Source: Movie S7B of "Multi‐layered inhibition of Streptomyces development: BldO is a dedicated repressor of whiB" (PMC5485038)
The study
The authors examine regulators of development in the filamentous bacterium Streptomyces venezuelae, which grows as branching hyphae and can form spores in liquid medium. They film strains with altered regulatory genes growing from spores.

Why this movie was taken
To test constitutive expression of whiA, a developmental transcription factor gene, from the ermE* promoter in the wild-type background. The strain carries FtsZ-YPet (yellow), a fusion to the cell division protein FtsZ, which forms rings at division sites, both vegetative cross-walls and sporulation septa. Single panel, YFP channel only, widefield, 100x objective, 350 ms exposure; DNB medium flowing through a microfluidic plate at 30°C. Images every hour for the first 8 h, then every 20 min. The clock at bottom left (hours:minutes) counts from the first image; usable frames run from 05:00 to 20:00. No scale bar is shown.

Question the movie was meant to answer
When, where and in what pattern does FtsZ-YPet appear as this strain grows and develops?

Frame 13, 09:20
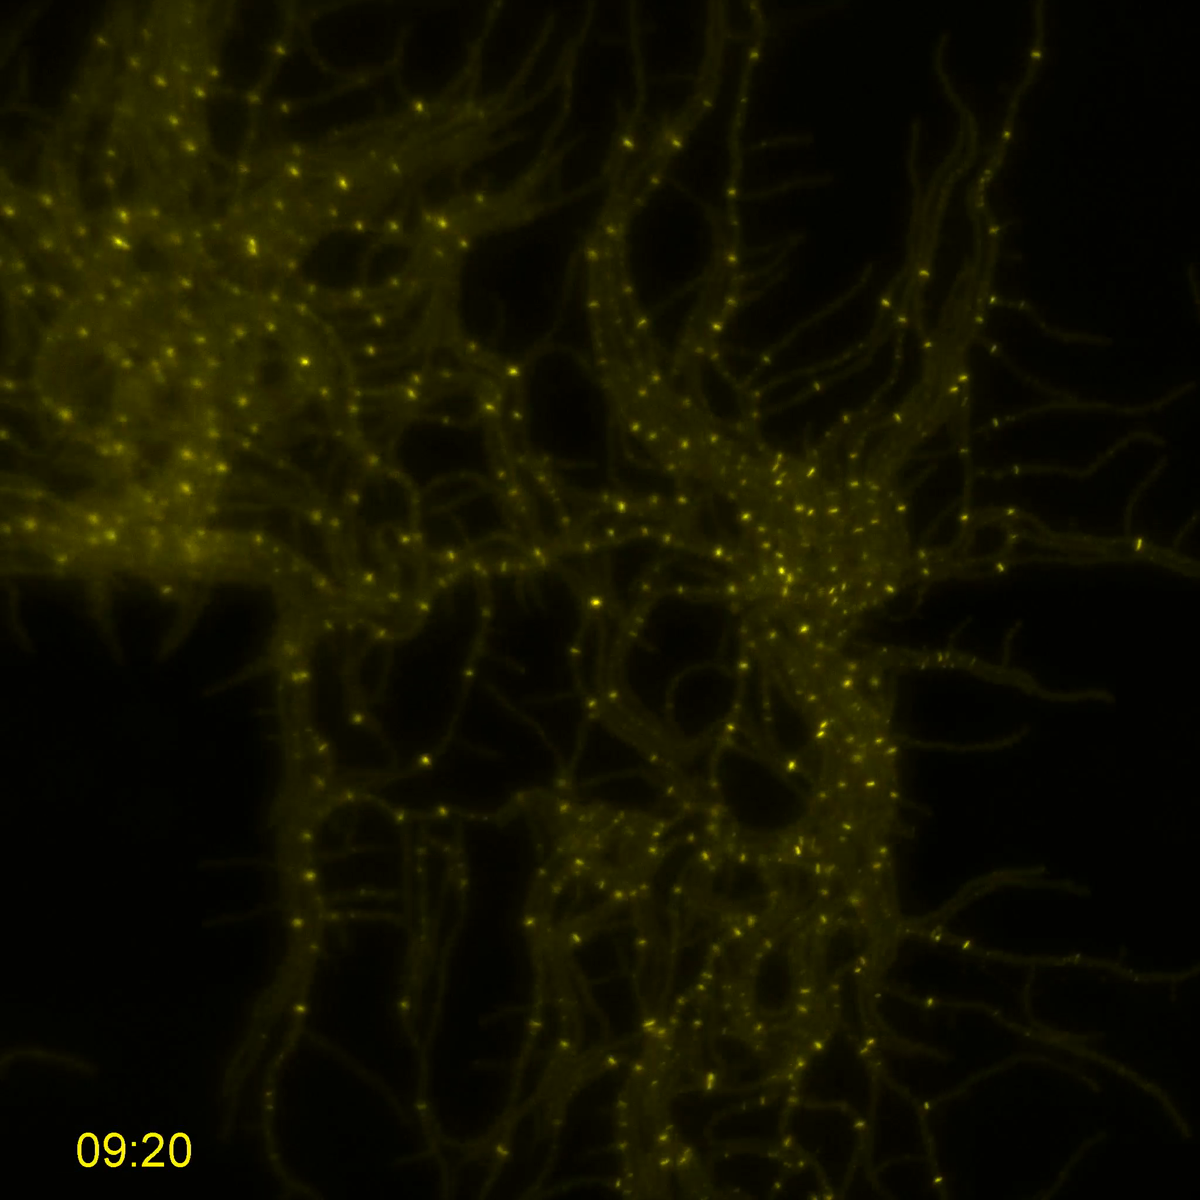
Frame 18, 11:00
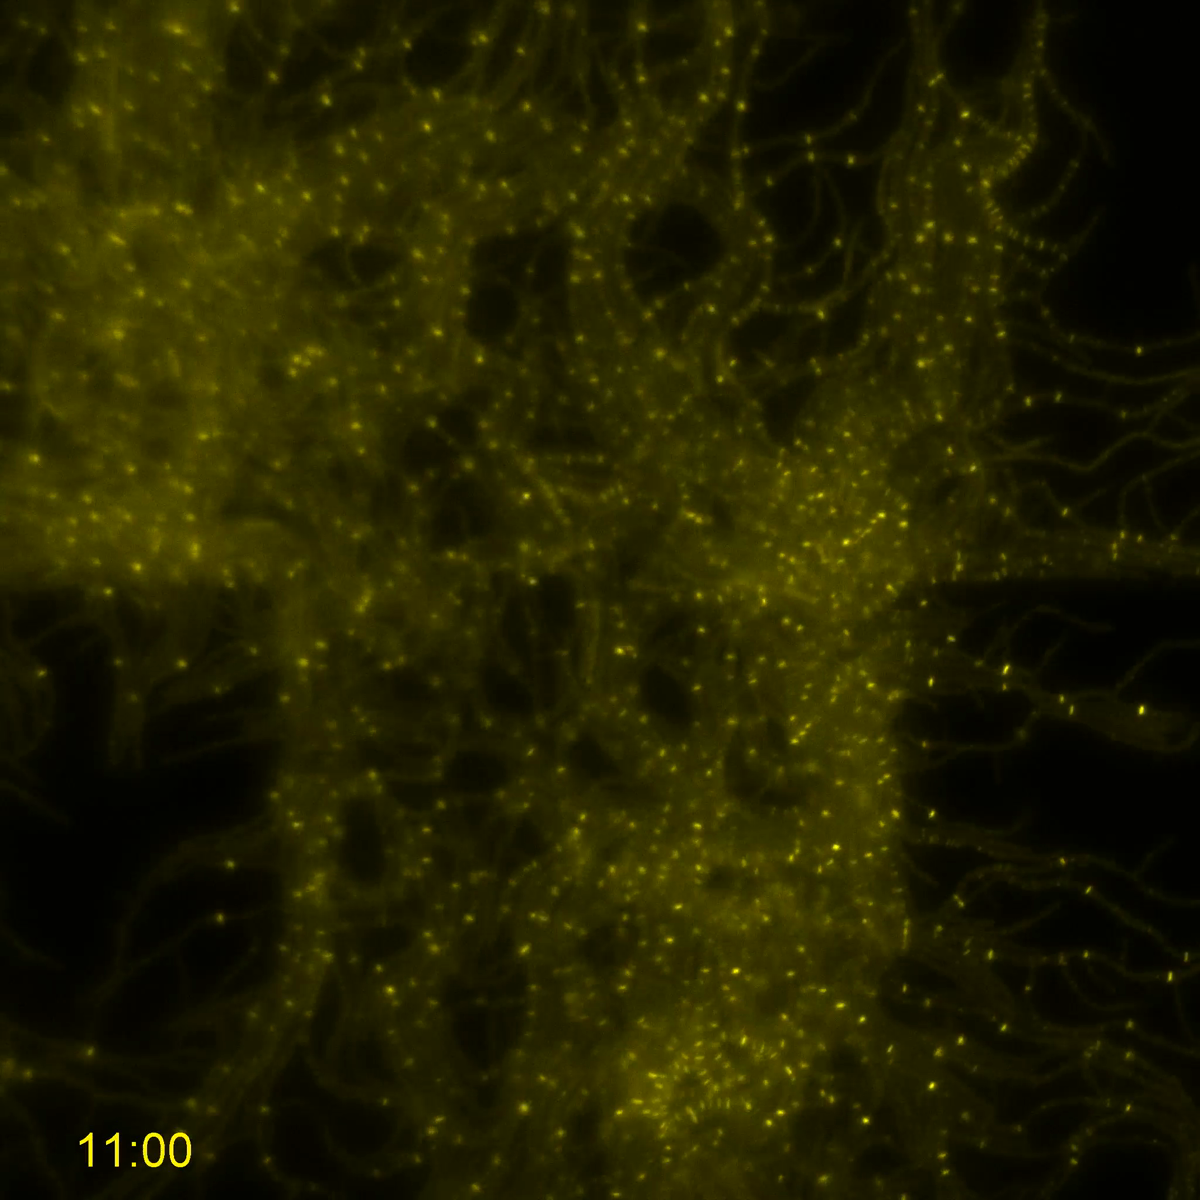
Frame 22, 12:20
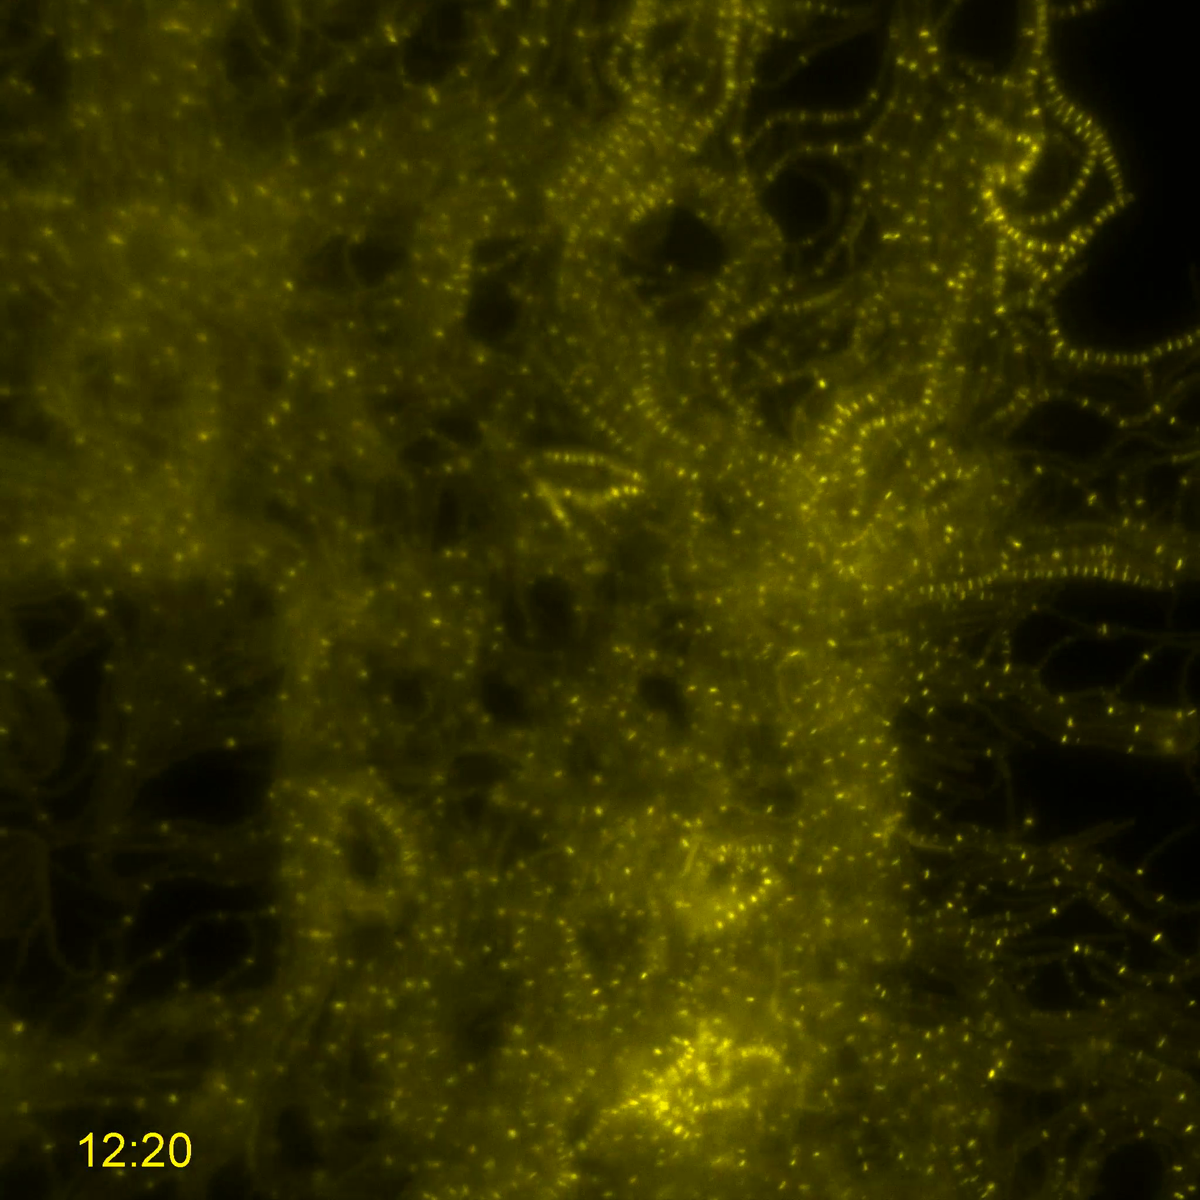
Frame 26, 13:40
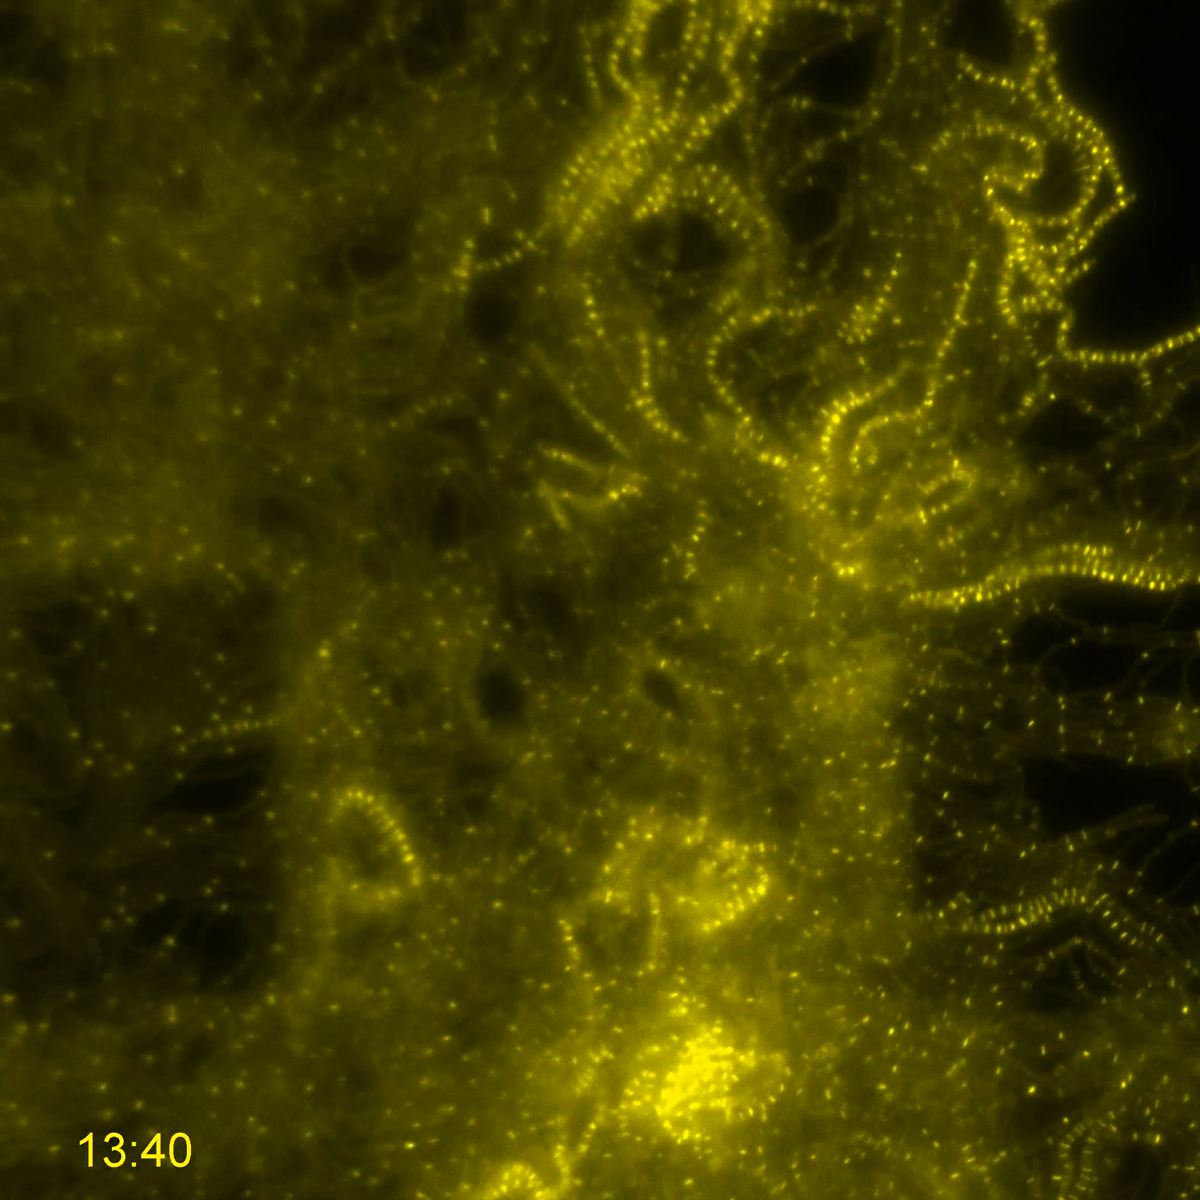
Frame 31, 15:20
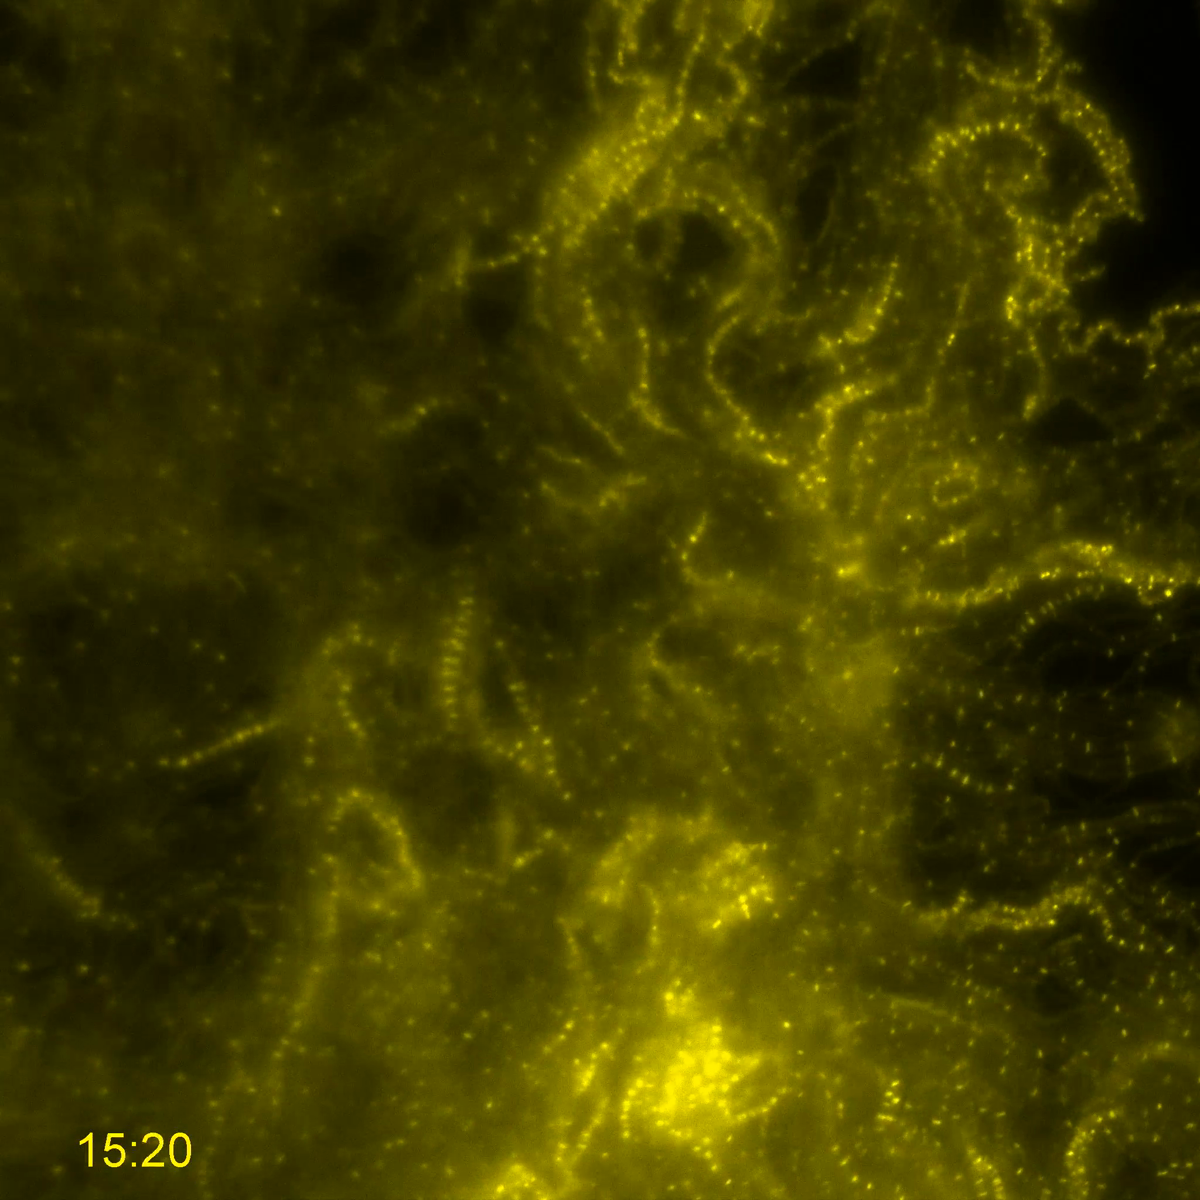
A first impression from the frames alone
The mycelium that becomes dense first is the one that does not sporulate. Seen: the upper-left mycelium is the most crowded by 08:00 and full of single FtsZ-YPet bars until about 10:40. It then loses most visible bars and shows almost no clear ladders through 20:00. The sparser right-hand and lower mycelia ladder from about 10:40 to 12:20. Known: nutrient limitation and crowding are generally expected to favour development. Inference: density alone does not set commitment here. Lineage, local flow, chamber height or a diffusible inhibitor may hold this mycelium in a non-dividing, non-sporulating state even though it presumably carries constitutive whiA. Out-of-focus layers could hide some ladders.

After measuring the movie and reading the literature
An early-crowded patch makes no visible spores
In one chamber of filamentous Streptomyces bacteria, a patch that filled in early lost its cell-division protein signal and showed no spores by 20 hours, while that signal rose in the neighbouring areas, including a junction that was equally crowded early, and spores appeared in parts of the upper right.

Tests that could not be made come first: no z-stack, viability marker, flow map, lineage tracking or second field exists here, and junction and lower-centre DIC were not examined magnified. The cause is therefore untested, and this describes one patch in one field.

Streptomyces venezuelae hyphae place scattered FtsZ rings as vegetative cross-walls, then raise FtsZ and lay ladders of rings that become spores. The first reader noticed that the upper-left mycelium, crowded early, never seemed to ladder.

The lack of development is real over the filmed period. Upper-left YFP peaks near 12:00 and falls by nearly half by 20:00, while the other boxes rise to about 14:00. Between 11:00 and 14:20, 17 of 24 upper-left tiles fall and none gains more than 5.9 units; all 118 other usable tiles gain. The periodic-bar score falls from 42% to under 1% of the area; sharp ladders pasted at one site are recovered at quarter strength. In the paired DIC movie, upper-left filaments stay smooth while parts of the upper right break into spores from about 15:00. Many upper-right hyphae also stay smooth, so sporulation is patchy there too. Falling total light argues against blurred, hidden ladders but does not exclude them.

The title needs narrowing. The right-hand junction was equally dense at 08:00 (25.0 against 26.2 units). Of the tiles confluent by then, 0 of 5 upper-left and 3 of 3 junction tiles later gained FtsZ signal. With density matched, 22 of 22 upper-left tiles stay at a ratio of 1.13 or less and 24 of 24 right and lower tiles reach 1.30 or more. Early density alone thus does not predict the FtsZ rise. Whether the dense junction itself sporulated was not shown, so the reader's stronger wording about commitment is only partly supported.

Why the patch stalls is open. It became static earlier than the upper right, but the junction was equally static by 13:20. The response is graded and follows horizontal position more than confluence time, which favours local environment over clone; tiles are not independent.

Wild type and complemented bldO lean the same way, with a known confound, so a whiA effect is not needed. The whiB overexpressor ladders in its dense centre early, before comparable ageing.

The paper says only that whiA overexpression left timing and extent of development unchanged. Dense centres dying before sporulation are known on agar (PMC1249576). I judge this a modest new case of known heterogeneity.

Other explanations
Probabilities overlap; several can hold together.
1. Ladders hidden by focus or haze (about 10-15%). For: strong haze. Against: out-of-focus ladders would still add light in widefield, yet total light falls; DIC smooth. The injection control used sharp ladders only. A z-stack is needed and cannot be had.
2. Chamber position or flow alone, without crowding (about 25%). For: column predicts best; DIC shows pads and steps. Against: the left edge lower down gains 17-36 (column 0, rows 6-10). Flow direction and trap height at this field were not found.
3. Lineage (about 15%). For: roughly one mycelium's territory. Against: apparently two founders, graded border. Lineage not tracked.
4. Late rather than never (about 30%). The movie stops at 20:00; wild type appears to add ladders late (by eye).
5. Death (about 20%). For: falling YFP, static DIC. Against: no lysis seen. No viability marker.
6. Bleaching or shading as the whole cause (under 5%): same exposures, other boxes rise.
7. Diffusible inhibitor (about 5%): untested.

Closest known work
Nearest: PMC1249576 (opened at search passages), S. antibioticus and other species on agar. Same: development varies across the plane, dense circle centres are mostly dead before sporulation, and inoculum density matters. Differs: plates, larger scale, live/dead stain, and spores later form inside circles too. Left as new: FtsZ level followed over time in one perfused patch, beside an equally dense area where it rises; single field.
PMC6428758 (opened at search passages): same S. venezuelae FtsZ-YPet assay; passages read do not score position.
PMC3897704 (opened, no passage matched): abstract only, differentiation in non-sporulating liquid S. coelicolor.
PMC5958208, PMC6629963 and PMC6972715: search openings only; pellets, and fungal hyphal subpopulations.

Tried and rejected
Collinear-chain detector: insensitive even where ladders are obvious (maximum 1.8 upper right); replaced by the Gabor score. Adaptive-threshold spot count: rises as the patch dims. A bottom-left 'dense' tile is the burned-in clock, dropped. DIC texture does not mark fate (upper left about 10.1, others 10.4-11.7). YFP ratio against early density (-0.69) is inflated by sparse tiles filling in; matched comparisons used instead. DIC of S3B was opened but not analysed. Not run: z-stack, lineage tracking, magnified DIC of junction and lower centre, bar score in other movies; no calls remained.

